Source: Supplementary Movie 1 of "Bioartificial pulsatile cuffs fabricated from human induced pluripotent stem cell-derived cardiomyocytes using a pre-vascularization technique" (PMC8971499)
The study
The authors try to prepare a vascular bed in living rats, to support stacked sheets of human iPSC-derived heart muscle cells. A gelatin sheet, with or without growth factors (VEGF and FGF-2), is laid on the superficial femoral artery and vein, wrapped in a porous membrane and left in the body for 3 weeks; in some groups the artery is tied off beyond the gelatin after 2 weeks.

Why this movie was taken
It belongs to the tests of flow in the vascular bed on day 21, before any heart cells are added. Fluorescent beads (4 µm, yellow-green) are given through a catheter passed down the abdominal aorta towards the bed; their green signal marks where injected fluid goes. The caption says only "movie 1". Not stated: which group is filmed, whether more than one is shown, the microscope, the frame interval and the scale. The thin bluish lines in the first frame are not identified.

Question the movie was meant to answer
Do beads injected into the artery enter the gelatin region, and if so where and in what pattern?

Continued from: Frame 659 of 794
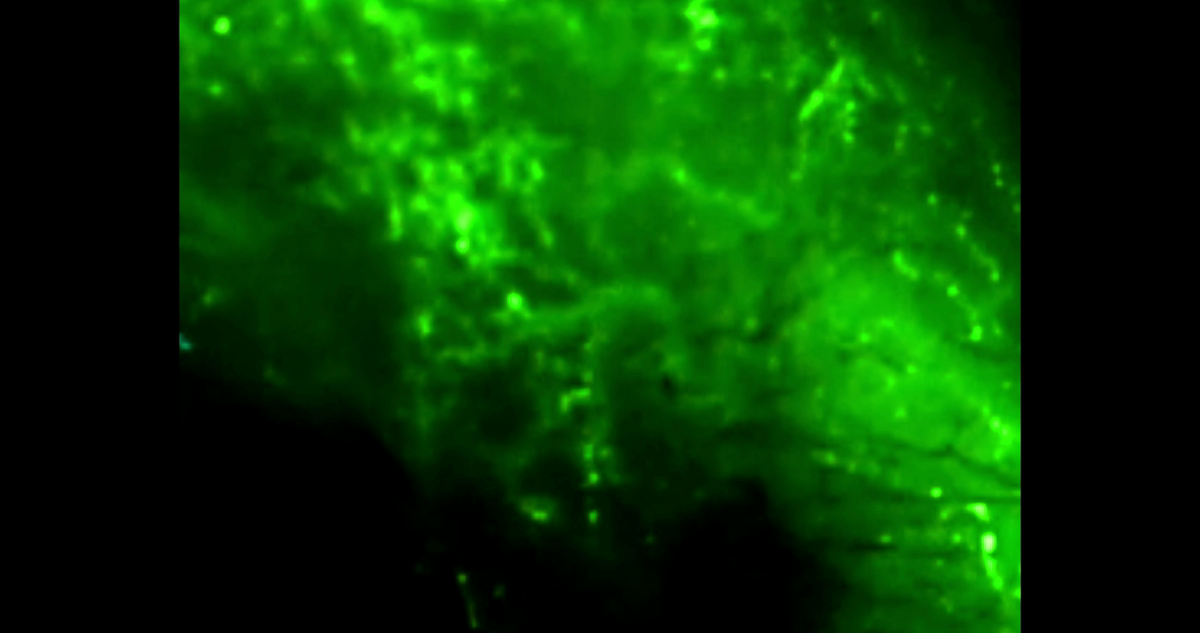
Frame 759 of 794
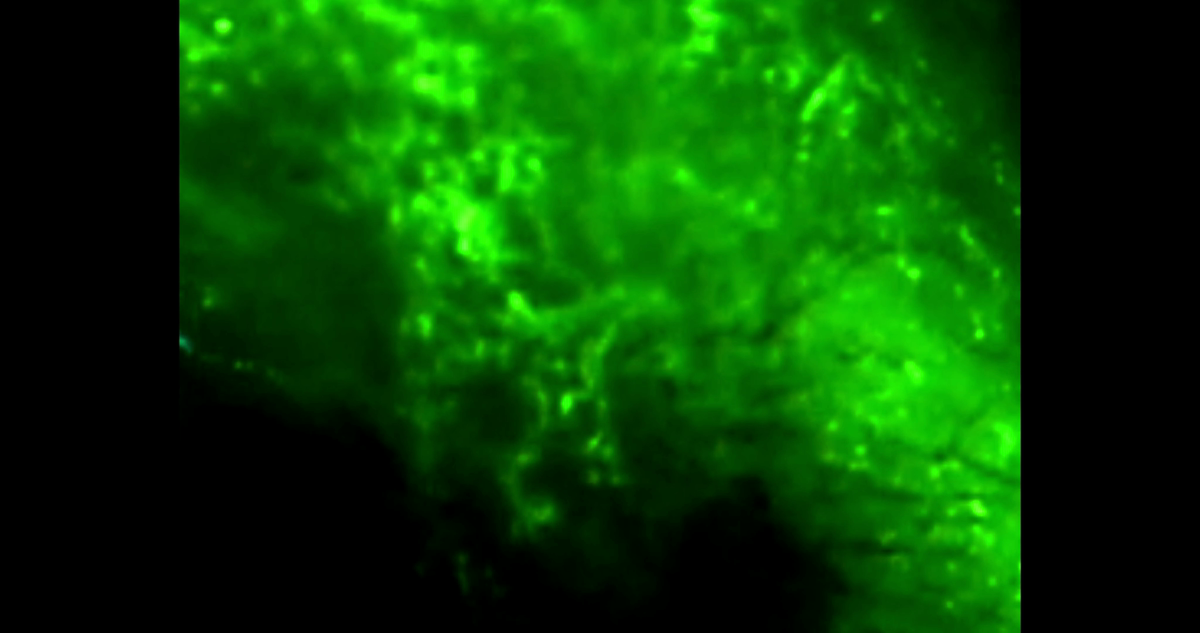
A dense slug of beads passes through the vertical vessel at the dark margin and empties toward the arch, giving the clearest through-flow so far. Separate lit stretches join into a nearly continuous channel. Its leading end advances from the dark tissue and reaches the arch by about frame 705, and its deep end then clears first, so the signal contracts toward the arch before dimming to a thin, broken trace. The near-arch part swells as beads crowd there, probably at a bend or at the junction, before being released.

A bright spot on the short side twig was already present as the slug began and does not move while it passes, so those beads are probably lodged there or in slow flow.

The original side branch also refills. A train leaves the patch deeper in the margin and runs toward the fork, leaving a faint, beaded line by the end. That patch is therefore probably the upstream part of the same branch, not an isolated deposit.

The mesh cluster and long-stationary bead persist, so local trapping remains likely alongside flow. The line deep in the dark area fades, and a sparse dotted track appears along its far edge, possibly another thinly supplied vessel.

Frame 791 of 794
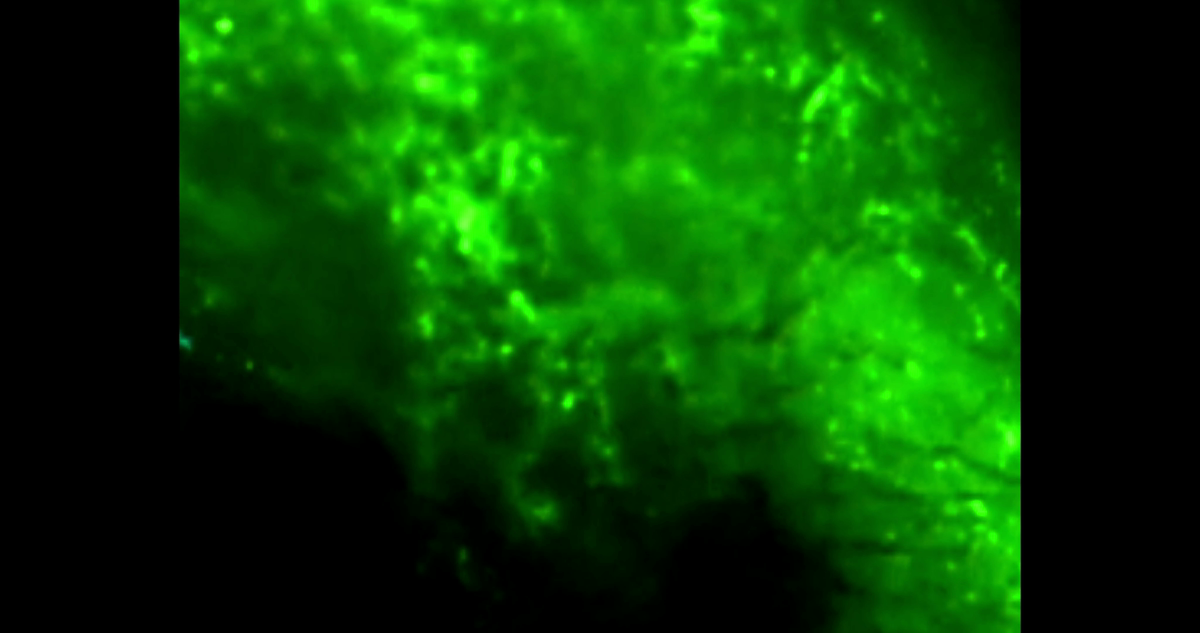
The small vessels at the dark margin carry fewer beads as the movie ends, but they are still being supplied. The vertical vessel below the arch breaks from a near-continuous trace into spots that keep shifting toward the arch, as in the earlier trains, until only a faint, broken line remains. This fits sparse beads draining through an open lumen. The original side branch dims too, leaving mainly its deep patch.

The bright spot on the side twig, by contrast, still holds its place, so those beads are probably slowed or lodged. The mesh cluster also persists. Along the distal band's flank, a short beaded chain strengthens and lasts, so delivery there continues.

Overall, arterial beads enter a branching, unevenly supplied small-vessel network. Two branches at the dark margin converge on one channel, which probably collects blood, while other sites probably trap beads. Without marked gelatin edges, the movie alone cannot show how much of this lies inside the graft, and the onward route to a large vein is not followed.

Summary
Three weeks after grafting, beads injected upstream test whether vessels around the femoral bundle have open lumens joined to the artery. Times are frame numbers, as the frame interval is unknown. No bead-filled vessel is visible at frame 1. Beads light a proximal patch from about 47, run along a narrow trunk to the distal band by 57, and then fill many small paths by 73. A broad deep glow spreads outward along the band at 79–91, and fine winding branches flank it by 175. Toward 257 these become a denser mesh, while one curved vessel clears and a thin vessel beside the band carries beads back toward the centre.

At 259 the movie cuts to a magnified, slower replay of the same injection, starting again near frame 125; only what follows about 500 is new. Trains of beads travel along a side branch from its deep tip to the fork and leave through an arched vessel (about 287–385). A second, vertical vessel drains toward the arch from about 500 and carries a dense slug at about 660–740. By 791 these vessels carry fewer beads, but the mesh cluster remains bright, so through-flow and probable trapping coexist.

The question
Partly. Beads clearly enter tissue around the femoral bundle in a branching, patchy pattern: a broad central column, a winding mesh and small side branches, with the dark area only sparsely reached (frames 47–257). Repeated trains moving one way along fixed paths (about 287–791) show open lumens with through-flow. Two branches and probably an oblique vessel converge on the arch, so it is probably a collecting venule, but its route to the femoral vein is not followed. The diffuse glow fits deep vessels, but local leakage is not excluded.

The movie does not show whether these vessels lie inside the gelatin, because its edges are unmarked, nor whether they are new. With the group unstated and no comparison identifiable, it cannot show an effect of growth factors or ligation. The close-up is not a second experiment.

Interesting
1. Two neighbouring tributaries of the arch carry beads in separate trains, sometimes together (287–791). Feeding capillaries may open and close upstream, or beads may be shared unevenly at forks, although pulsed injection could do the same. The direction and uneven filling are fairly certain; the cause is not. High-speed bead tracking at constant infusion pressure, with and without a vasodilator, would help.

2. Beads persist in the mesh (about 475–791), beside the fork (about 345–791) and on a side twig (about 660–791). In rat muscle, 10 µm beads block terminal arterioles (PMC7154729), so single 4 µm beads should pass more easily; narrow or blind-ended lumens, clumping or macrophage uptake could hold them. Retention is likely, its cause unknown. A bead-free flush, followed by sections stained for endothelium, macrophages and perfused lectin, would separate these.

3. The thin vessel beside the distal band carries beads opposite to the first arterial arrival (about 190–235), while dark, partly forked lines cross the glowing band. The first may be a returning vein or a recurrent artery; the dark lines may be blood-filled vessels without beads, or fibres. I am fairly confident of the direction, less so of vessel type. A circulating plasma dye with depth-resolved imaging, then artery and vein markers, would test this.

